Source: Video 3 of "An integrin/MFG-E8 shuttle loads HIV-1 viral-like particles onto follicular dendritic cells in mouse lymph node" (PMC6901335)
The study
The authors inject fluorescent, non-replicating HIV-1 viral-like particles (VLPs) into mice and image lymph nodes to study how macrophages lining the subcapsular sinus (SCSMs), follicular dendritic cells and B cells handle them, and what the bridging protein MFG-E8 does.

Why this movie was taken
To image VLPs and MFG-E8 together in the inguinal lymph node by live two-photon microscopy. Part 1: an MFG-E8 knockout mouse injected at the tail base with VLPs (NL4.3-GFP, green) premixed for 30 min with Alexa Fluor 594-labelled recombinant MFG-E8 (red); blue is second harmonic signal from the capsule. Imaging began 25 min after injection. Left panel, all channels; right, same view without red. Scale bar 10 µm. Part 2, one panel: VLPs (green) injected 1 h before imaging; endogenous MFG-E8 (red) shown by antibody injected 30 min before; blue, wild type B cells (on-screen label). Mouse genotype not stated. Scale bar 5 µm. Yellow means red-green overlap. A circle and an arrow are added by the authors. Clock h:min:s; the parts are separate recordings; frame interval not stated.

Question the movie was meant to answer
Where are the VLP and MFG-E8 signals relative to each other and to the sinus and SCSMs, and how do they behave over time?

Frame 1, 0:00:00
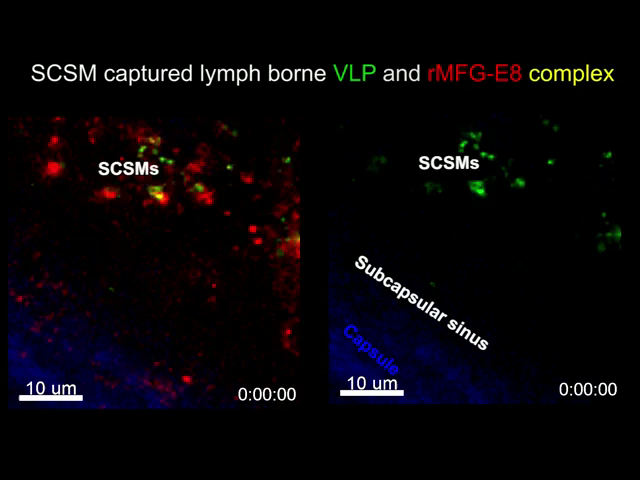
Lymph draining from the tail base enters the inguinal node through the subcapsular sinus, a channel between the collagen capsule and a floor lined by SCSMs. In other studies, these macrophages capture lymph-borne particles and relay antigen to B cells just beneath them (PMC6413714), which can carry it to follicular dendritic cells. MFG-E8 is a secreted bridging protein: it binds phosphatidylserine, which HIV-1 envelopes expose, and αv integrins on phagocytes (PMC6805584). It could therefore tether VLPs to SCSMs, but SCSMs also capture retroviruses directly through CD169 (PMC6331384), so capture here need not depend on MFG-E8. Because this host lacks its own MFG-E8, specific MFG-E8 signal should come from the injected recombinant protein.

About 25 min after injection, capture is already well under way. VLPs sit in clusters along the SCSM zone, across the sinus from the capsule's second harmonic signal, while the sinus between holds only a rare faint VLP spot. Virions are smaller than the microscope can resolve, so the micrometre-wide patches are probably many particles gathered on or in single cells. MFG-E8 concentrates in the same zone and overlaps some VLP clusters, consistent with arrival or retention as complexes. The match is partial: many MFG-E8 deposits lack detectable VLPs, probably free protein bound by cells, and sparse specks lie along the capsule. SCSMs are unlabelled, so one frame cannot separate surface-held from internalised cargo.

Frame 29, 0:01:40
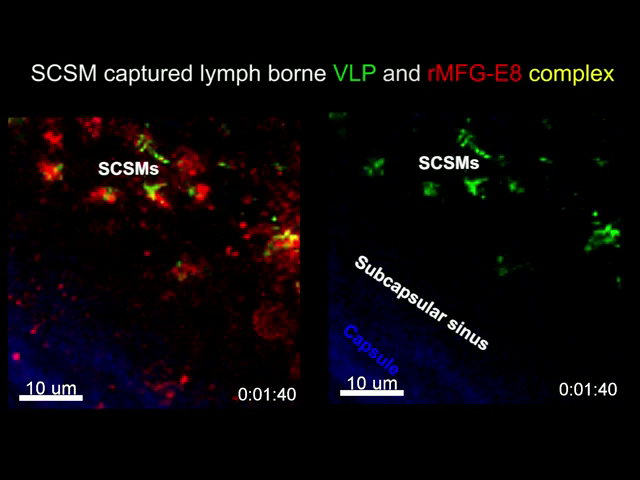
The SCSM zone keeps hold of its cargo: over 100 s the main VLP clusters stay within a few micrometres of where they began, as expected for particles bound to or inside resident cells rather than carried by lymph. They are not inert. The central cluster spreads from a compact patch into a pronged shape, with VLPs and MFG-E8 side by side and only partly overlapping, and nearby VLPs form a beaded row. Both suggest cargo following macrophage membrane or processes, though the cell outline is unseen.

VLPs also become clearer beside deposits that looked mostly MFG-E8 alone, so weak signal explained part of that separation. A mixed patch brightens on the sinus side, and the cluster at the field edge strengthens. These gains are part of a field-wide rise: by 0:40 total VLP signal has about doubled and MFG-E8 has risen by nearly half, then both dip at 1:00 and partly recover. A rise and dip shared by separate clusters fits a small focus shift better than new capture, although some capture could be hidden within it.

A round cell, about 7 µm wide, moves into view near the sinus, with MFG-E8 signal around its rim and no clear VLPs. It is probably a lymphocyte or other mobile cell with surface-bound protein.

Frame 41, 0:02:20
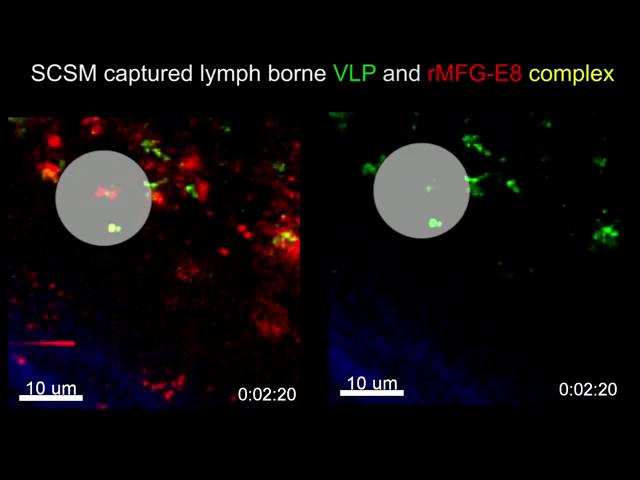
Lymph is still bringing cargo to the macrophages. Two compact VLP-bright bodies, absent at 1:40, appear in the sinus near the capsule side at 2:00. By 2:20 that site is empty, and a similar pair, now touching, lies a few micrometres short of a captured cluster in the SCSM zone. At least the larger one also carries MFG-E8 signal, which fits an incoming complex. If these are the same bodies, they crossed about 20 µm in 20 s, roughly 1 µm/s. That is far faster than lymphocytes crawl, so flow probably carried them. With no intermediate positions, a second pair remains possible. Each is about a micrometre wide, so probably an aggregate or vesicle-bound group. Contact with a macrophage is not yet shown.

The resident clusters hold their places, supporting stable retention. The mixed patch that brightened on the sinus side has faded again, so it is weaker evidence of capture than I suggested.

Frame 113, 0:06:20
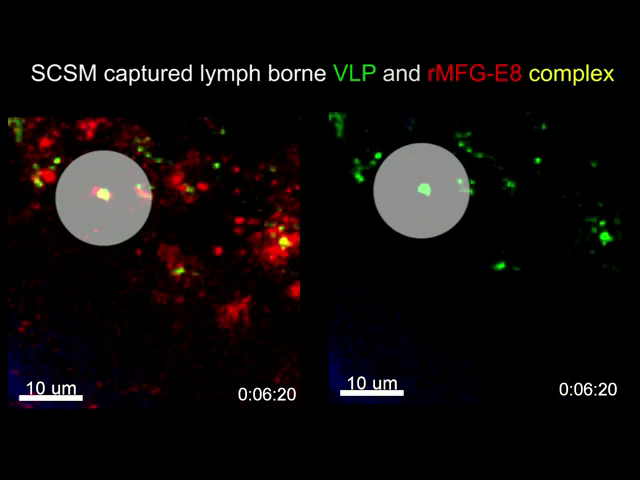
The SCSM zone now gathers in the incoming complex. The pair seen at 2:20 is a single VLP-bright body with MFG-E8 signal by 2:40. It closes about 3 µm on a resident MFG-E8-rich deposit by 3:40, then slows. From 4:00 the two abut, from 5:20 they form one mixed body, and by 6:20 that body is compact. The approach, roughly 2-3 µm/min, is far slower than the apparent arrival, and its direction is steady. That suggests the complex was tethered and drawn along a macrophage process or membrane, although slow drift remains possible and no process is seen. The deposit's own faint VLP spot also brightens before contact. The compaction fits surface clustering or uptake into a shared compartment, which this resolution cannot separate.

From 5:20, VLPs strengthen on a diffuse MFG-E8-bearing patch on the sinus side that previously held only faint specks, and by 6:00 they form a bright spot. This may be new capture, but the capsule's signal has fallen to about a third of its level at 2:20, suggesting some depth shift. The MFG-E8-rimmed cell changes from round to elongated and moves several micrometres toward the SCSM clusters, supporting a motile cell, still without clear VLPs.

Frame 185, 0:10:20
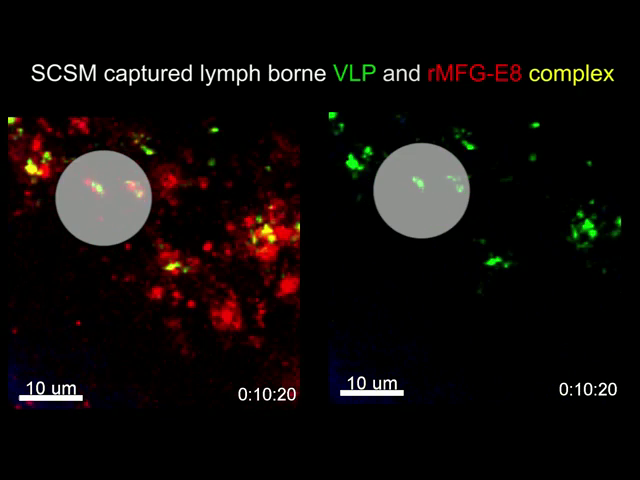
The macrophage zone keeps the captured complex but slowly rearranges it. The mixed body stays compact through 8:00. It dims sharply for one time point at 8:20, when VLP signal also dips across the field, and is back at full size by 8:40, so that loss was probably focus or tissue motion. A more lasting change follows: from 9:00 the VLP signal shrinks step by step, and by 10:20 it is a small oblique pair beside MFG-E8. Cargo sliding along membrane or sorting between compartments would fit, as would the body turning or sinking out of focus. Its small net shift resembles that of neighbouring clusters, so it is probably tissue drift.

The large MFG-E8-rich patch near the field edge loses its dominant VLP spot by 8:20, and this does not reverse: several smaller spots then spread across about 5 µm. That suggests redistribution within or over one cell, though new particles may contribute.

The sinus-side patch keeps its VLPs and extends them beside a second spot, strengthening the case for new capture followed by retention. MFG-E8 alone still marks many deposits. One is the formerly mobile MFG-E8-rimmed cell, which has nearly stopped and brightens without clear VLPs. Near the capsule, an MFG-E8 body about 2.5 µm wide moves 6-7 µm between 8:40 and 9:00 and is then gone, the only clear passer-by here.

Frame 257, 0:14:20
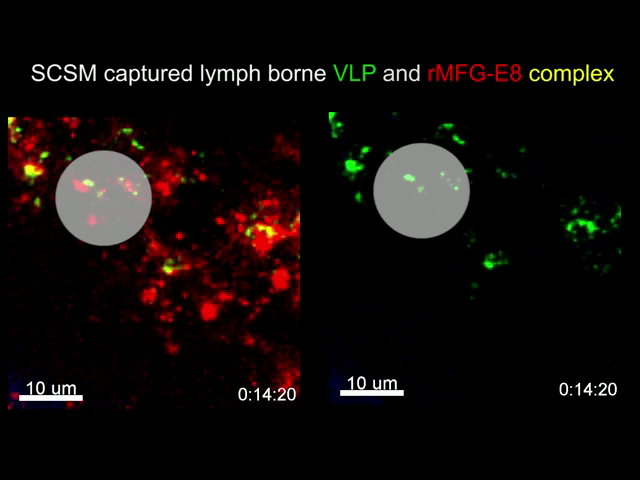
The macrophage zone goes on holding its load while rearranging it locally. In the large MFG-E8-rich cluster near the field edge, scattered VLP spots gather by 11:40 into a ring or arc a few micrometres across, partly surrounding an MFG-E8-rich centre. The arc persists to 14:20, becoming flatter. VLPs lining a membrane fold or the edge of a compartment would fit, but without a macrophage marker the surface and interior cannot be told apart.

The captured complex dims, brightens into a compact mixed body at 13:00, then becomes a short VLP streak beside MFG-E8, with a smaller VLP spot nearby. This repeated joining and parting favours linked, mobile cargo over fusion. The sinus-side patch also fades at 12:20 and returns, so depth shifts probably contribute to both.

MFG-E8 keeps building up. The cell that entered with an MFG-E8-bearing rim condenses where it stopped into a dense, VLP-free body, and MFG-E8 beads line up farther sinus-ward from 11:40, perhaps along a process. Across the field MFG-E8 signal is about 1.7 times its 2:20 level, rising faster than VLP signal, so its binding or redistribution does not require detectable VLPs. The capsule's signal has almost gone over the same time, however, so a deeper focal plane may have brought some of these deposits into view.

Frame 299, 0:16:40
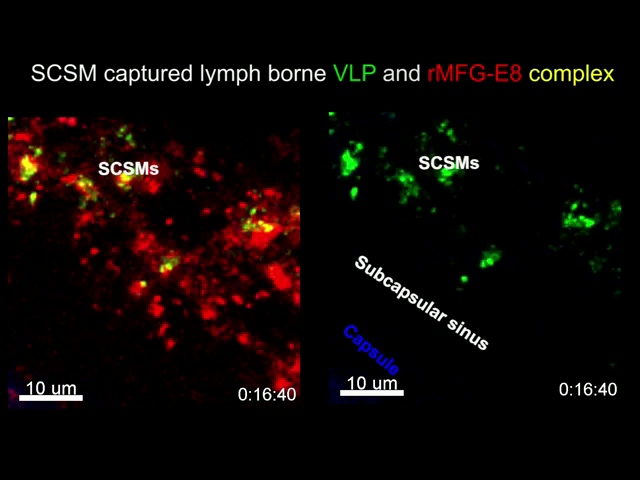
The macrophage zone retains its VLP-MFG-E8 cargo while something else passes through the sinus. An MFG-E8-bright body, roughly 4 µm across and without clear VLPs, appears in the sinus at 14:40. A body of the same size lies about 7 µm nearer the capsule at 15:00, so these are probably one object. A smaller MFG-E8 body is also present at 15:00, and only fragments remain at 15:20-15:40, too different in size to link; none remains by 16:40. About 20 µm/min is far slower than the VLP pair's apparent arrival and not beyond a fast cell, so a lymph-borne aggregate, cell fragment or small cell would all fit.

Among the resident cargo, the earlier captured complex and the neighbouring beaded row spread into broader VLP patches mixed with MFG-E8, mainly from 15:40. The cluster beside them broadens too, and the capsule's signal is nearly lost, so depth shift may contribute to apparent redistribution. A faint VLP spot on a sinus-ward MFG-E8 deposit persists and brightens, supporting retention there. The VLP arc breaks into a patch after 15:20, and the condensed VLP-free deposit loosens, so neither was a stable compartment. The authors' labels confirm the anatomy, but not whether cargo is internal.

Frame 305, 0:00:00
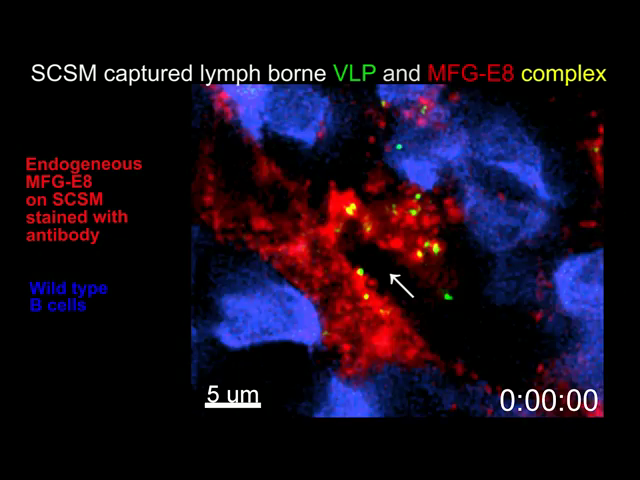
In this separate recording, an hour after VLP injection, VLPs sit on macrophage territory that carries the mouse's own MFG-E8, so the association does not depend on premixing VLPs with recombinant protein. The MFG-E8 antibody outlines a branched SCSM, or perhaps several touching ones, with two arms around an unlabelled cleft about 3 µm wide, where the arrow points. Because the antibody was injected into a living animal, it probably reports mainly exposed MFG-E8, although 30 min allows some uptake.

VLPs appear as discrete submicrometre to micrometre spots, some bordering the cleft. Several overlap MFG-E8, while others sit beside it, which fits surface tethering but does not exclude shallow internalisation. Large MFG-E8-rich areas carry no detectable VLPs, as in the first recording.

Wild-type B cells, about 8 µm across, press close to the macrophage. One VLP spot overlies a B cell's edge without clear MFG-E8, and another lies near an arm's tip. Cargo handover is therefore possible, but one time point cannot show it.

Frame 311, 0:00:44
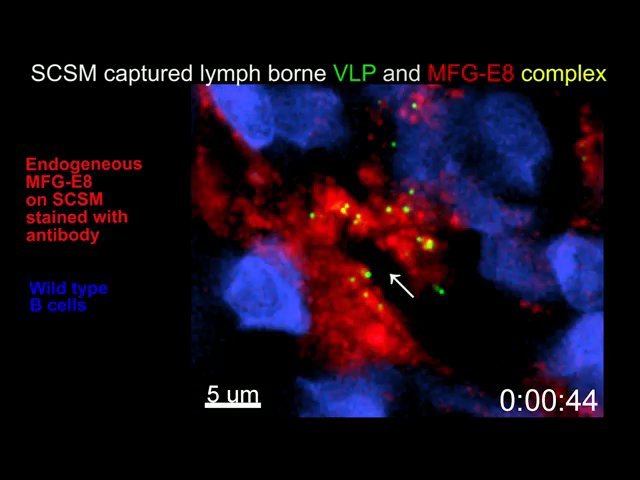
B cells move quickly over a macrophage that holds its VLPs almost still, so mobile neighbours repeatedly probe a stable cargo store. Within 44 s, the B cell beside the lower arm rounds up and shifts 2-3 µm along the macrophage, its tip overlapping MFG-E8 signal. On the other side, B cells remodel into a continuous band that meets the upper arm near MFG-E8-positive spots, though some apparent change could be cells crossing the focal plane.

Most VLP spots shift only about 1 µm or less, and many keep their MFG-E8 overlap, supporting tethering or shallow retention. Upper-arm spots and the cleft-edge spot draw roughly 1 µm closer together, so the cleft probably narrows as the macrophage flexes, which uniform drift would not explain. The spot near the arm's tip becomes a doublet, and small spots appear on the macrophage, through separation or focus.

The VLP I placed on a B cell's edge stays nearly fixed while that cell changes, weakening the handover reading; no transfer is visible.

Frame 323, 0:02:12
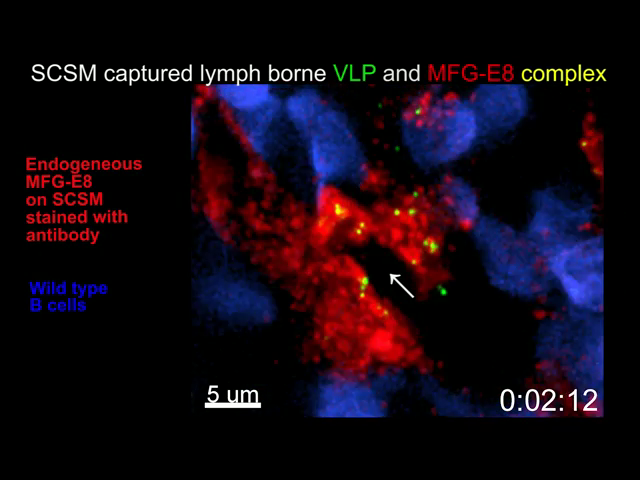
The macrophage keeps its VLP-MFG-E8 cargo in place while B cells leave and arrive around it. The B cell beside the lower arm flattens, pulls away by 1:28 and fades by 2:12, probably by crawling off and out of the focal plane, with no VLP visibly going with it. Meanwhile another B cell enters above the upper arm and elongates. By 2:12 its edge tapers onto an MFG-E8-rich ridge about 1.5-2 µm from a retained VLP pair, close enough to sample cargo, though no transfer is seen. The earlier B-cell band separates, and one cell rounds up over an MFG-E8-VLP patch that stays put.

Most VLPs shift by 1 µm or less. Those at the cleft edge form a short row, and a spot on the opposite side persists with MFG-E8, suggesting local rearrangement along the membrane or nearby compartments. One upper-arm spot disappears by 1:06, by movement or focus. The cleft narrows little further, so its earlier change was probably limited flexing.

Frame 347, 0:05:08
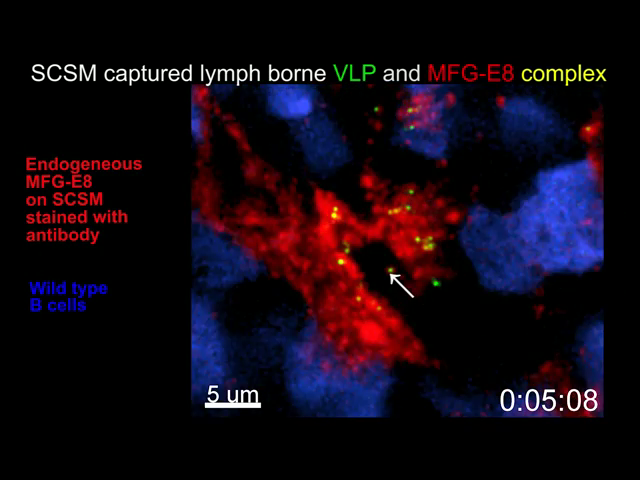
The macrophage now reshapes around its cleft and carries VLPs with it, so stable retention does not mean fixed position. The lower arm's edge draws back and the cleft becomes rounder. VLPs along that edge shift about 2-3 µm toward the cleft's base, while spots at its inner end come closer to them, if spot identities hold. The upper pair and arm-tip VLPs move less than 1 µm, so tissue drift alone cannot explain this. Membrane flow or retraction probably moves the cargo. A small mixed VLP-MFG-E8 spot appears inside the cleft only at 5:08, by arrival, detachment or focus.

B cells keep turning over. The one tapering onto the ridge withdraws without visible VLPs, another advances beneath the lower arm, and a third elongates against an MFG-E8 spot on the upper arm before a neighbour joins it. The MFG-E8-VLP patch above stays as its overlapping B cell changes shape, suggesting it belongs to another resident cell. No handover is visible.

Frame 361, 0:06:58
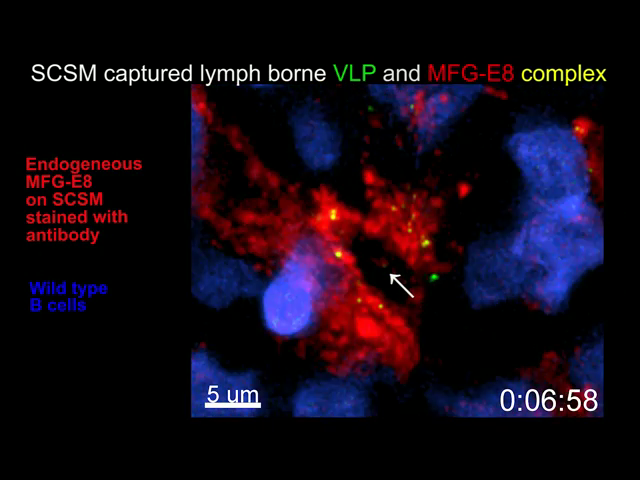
A B cell crawls onto the macrophage and reaches toward its retained VLPs, the closest approach to a sampling contact so far in this recording. It emerges as a thin crescent against the lower arm's outer edge by 5:52, fills out to about 5 µm by 6:14, then sends a broad extension across MFG-E8-bearing membrane. By 6:58 its body is rounded and the diffuse front lies within about 1-2 µm of the cleft-edge VLP. This shape suggests a polarised, migrating cell. Whether it touches the macrophage or passes above or below is unresolved, and no VLP visibly moves onto it.

The cleft-edge VLP, the pair above it and the lower-arm spots all shift by less than about 1 µm, so retention survives this contact. The mixed spot inside the cleft persists through 6:14, then loses VLP signal and nearly vanishes. Several upper-arm VLPs also dim as MFG-E8 becomes patchier, so a depth shift is likelier than release. Elsewhere, the B cell beneath the lower arm withdraws.

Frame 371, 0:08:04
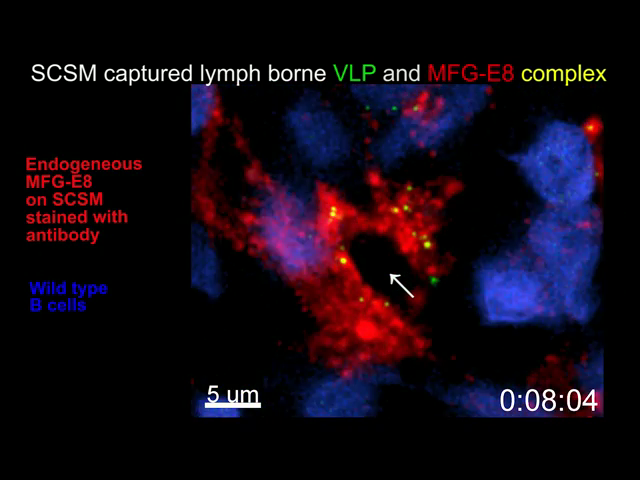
The B cell crosses the macrophage's MFG-E8-bearing surface without visibly removing its VLPs. By 7:20 its body has flowed into the broad front, leaving a narrow tail that retracts by 7:42, and by 8:04 the cell is a compact oval over the membrane beside the cleft. The rounded body I described at 6:58 was therefore its rear. It travels about 6-7 µm in 66 s, a typical pace for crawling B cells. It dims as it advances, so it may be slipping above or below the macrophage, and contact is still unproven.

The cell's side passes about 1-2 µm from the VLP pair and the cleft-edge VLP, yet these shift by less than about 1 µm and keep their MFG-E8 overlap. A very faint VLP-like speck over the cell at 8:04 is too weak to call pickup.

Several upper-arm VLPs reappear from 7:20, many with MFG-E8, supporting a depth change rather than release at 6:58. The spot inside the cleft does not return. Away from the macrophage, other B cells also change shape.

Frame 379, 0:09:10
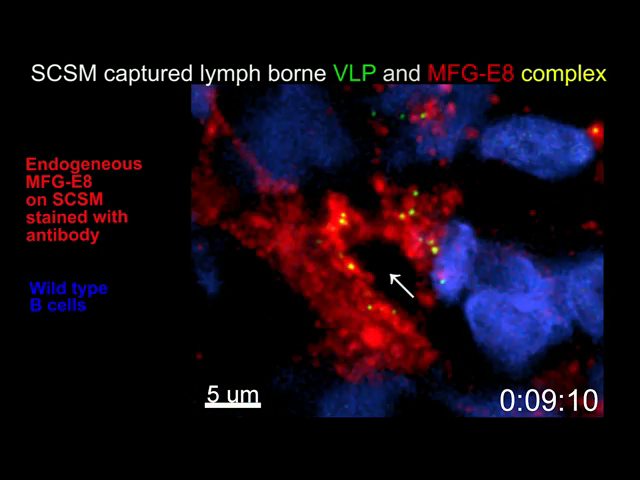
A B cell now presses against the upper arm and covers a retained VLP, replacing the earlier crossing as the best candidate for a sampling contact. Only a faint haze lies near the arm at 8:26. By 8:48 a bright lobe abuts its VLP-bearing edge, with a thin extension reaching the arm-tip VLP and a dim neck toward neighbouring B cells. By 9:10 it is an oval, about 7 by 3 µm, flattened along the arm, probably the front of a migrating cell or a small slice of one.

Between 8:48 and 9:10 the arm-tip VLP shifts about 1 µm onto the B cell's edge, beside faint MFG-E8 signal, while the nearest upper-arm VLPs barely move. B-cell pulling or early handover is possible, but the VLP's net shift since 8:04 matches theirs, so flexing or overlap in depth would also fit.

The earlier crossing cell fades by 8:48, leaving the VLP pair and cleft-edge VLP with the macrophage. Another B cell detaches from its neighbours and elongates.

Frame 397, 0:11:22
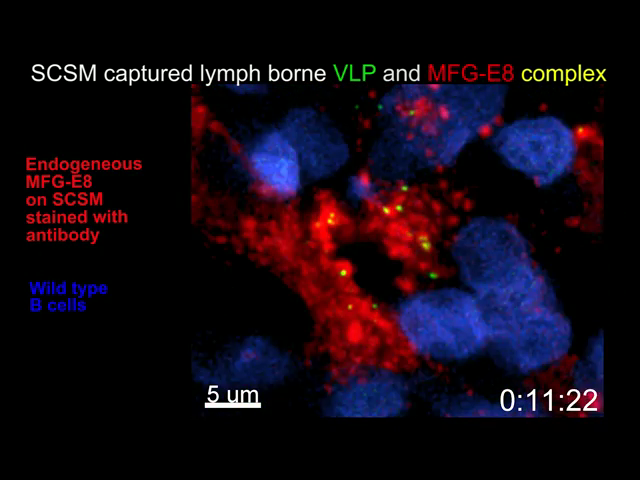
The macrophage keeps the arm-tip VLP through two successive B-cell contacts, so the handover I raised at 9:10 now looks unlikely. The oval B-cell body overlaps the upper arm at 9:32 and is gone by 9:54, probably out of the focal plane, leaving the VLP behind. A second B cell from the neighbouring group has by then spread about 5 µm into the gap beside the lower arm, and through 11:00 a tapered tip reaches the same VLP. By 11:22 the tip has withdrawn, with the VLP separate from the cell. From 9:10 to 11:22 the VLP shifts about 1 µm, matching the nearest upper-arm VLPs, which suggests anchorage to the macrophage or its processes.

The B cell's body stays against the lower arm, whose MFG-E8 deposits and VLPs shift about 1.7 µm away from it. Pushing or macrophage flexing could add to drift. Another B cell appears on the MFG-E8-rich ridge from 11:00, without visible VLPs. Brief sampling remains possible, but no particle visibly leaves.

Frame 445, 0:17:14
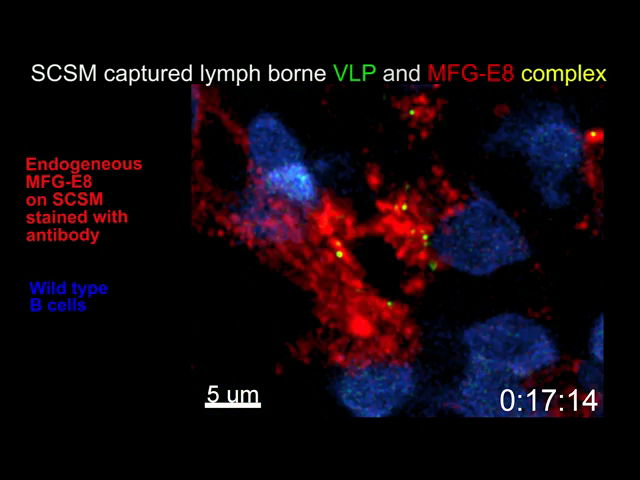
A B cell docks against the upper arm and stays for over three minutes, the most sustained contact at this site so far, yet the macrophage keeps its VLPs. The B cell separates from its neighbours by 13:12, reaches the MFG-E8-bearing edge by 13:56, and by 17:14 its flank abuts the arm-tip VLP and nearly touches another spot. Both VLPs shift less than about 1 µm and remain on the macrophage side. Such a pause would allow sampling, but pickup is not visible; faint VLP-channel specks late on appear over several B cells, so they are probably noise.

The arm-tip VLP's relation to MFG-E8 changes meanwhile. It was almost free of MFG-E8 signal for the first eight minutes, but from 16:30 it dims and overlaps MFG-E8 strongly. MFG-E8-bearing membrane may have extended around it, or the two may simply now lie in line at a different depth.

The B cell on the lower arm narrows, rounds up and is gone by 16:08, with no clear VLP carried off. The B cell overlapping the separate MFG-E8-VLP patch also disappears while the patch and a VLP spot remain, strengthening its assignment to another resident cell. Elsewhere, B cells advance over the MFG-E8-rich ridge. The cleft-edge VLP shifts about 1.5-2 µm toward the cleft's inner end, probably through macrophage flexing.

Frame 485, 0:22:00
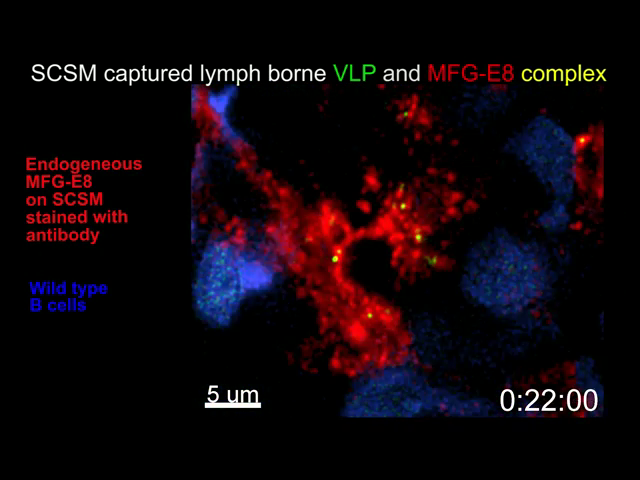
The docked B cell leaves the upper arm without visible VLPs, so even a contact of about four minutes ends with the macrophage still holding the arm's main spots. It stays at the arm's edge to 17:58; a gap opens beside the arm-tip VLP by 18:20, then the cell flattens and lines up with neighbouring B cells. By 22:00 a rounded cell, probably the same one, sits about 2-3 µm from the arm. The three main upper-arm VLPs and the cleft-edge VLP, with its fainter companion, each shift less than about 1 µm. Fainter VLPs do not all last: by now about a third fewer spots are detectable on the macrophage than at the start. Depth shift, bleaching, internalisation or loss could each explain this, and no departing particle is seen.

Across the MFG-E8-rich ridge, B-cell signal overlaps MFG-E8 puncta at 17:58-18:42, then emerges on the opposite side, with two bodies there by 22:00. One or more B cells probably squeeze over or under the macrophage's processes, though identities are uncertain. Fine VLP-channel speckle fills one of these cells but also others away from the macrophage, so it is weak evidence of pickup.

The cleft widens and rounds to about 4 µm, bordered by a thin MFG-E8-positive rim, suggesting continued macrophage reshaping. The lower-arm VLP's apparent 2 µm shift may be two spots alternating in visibility.

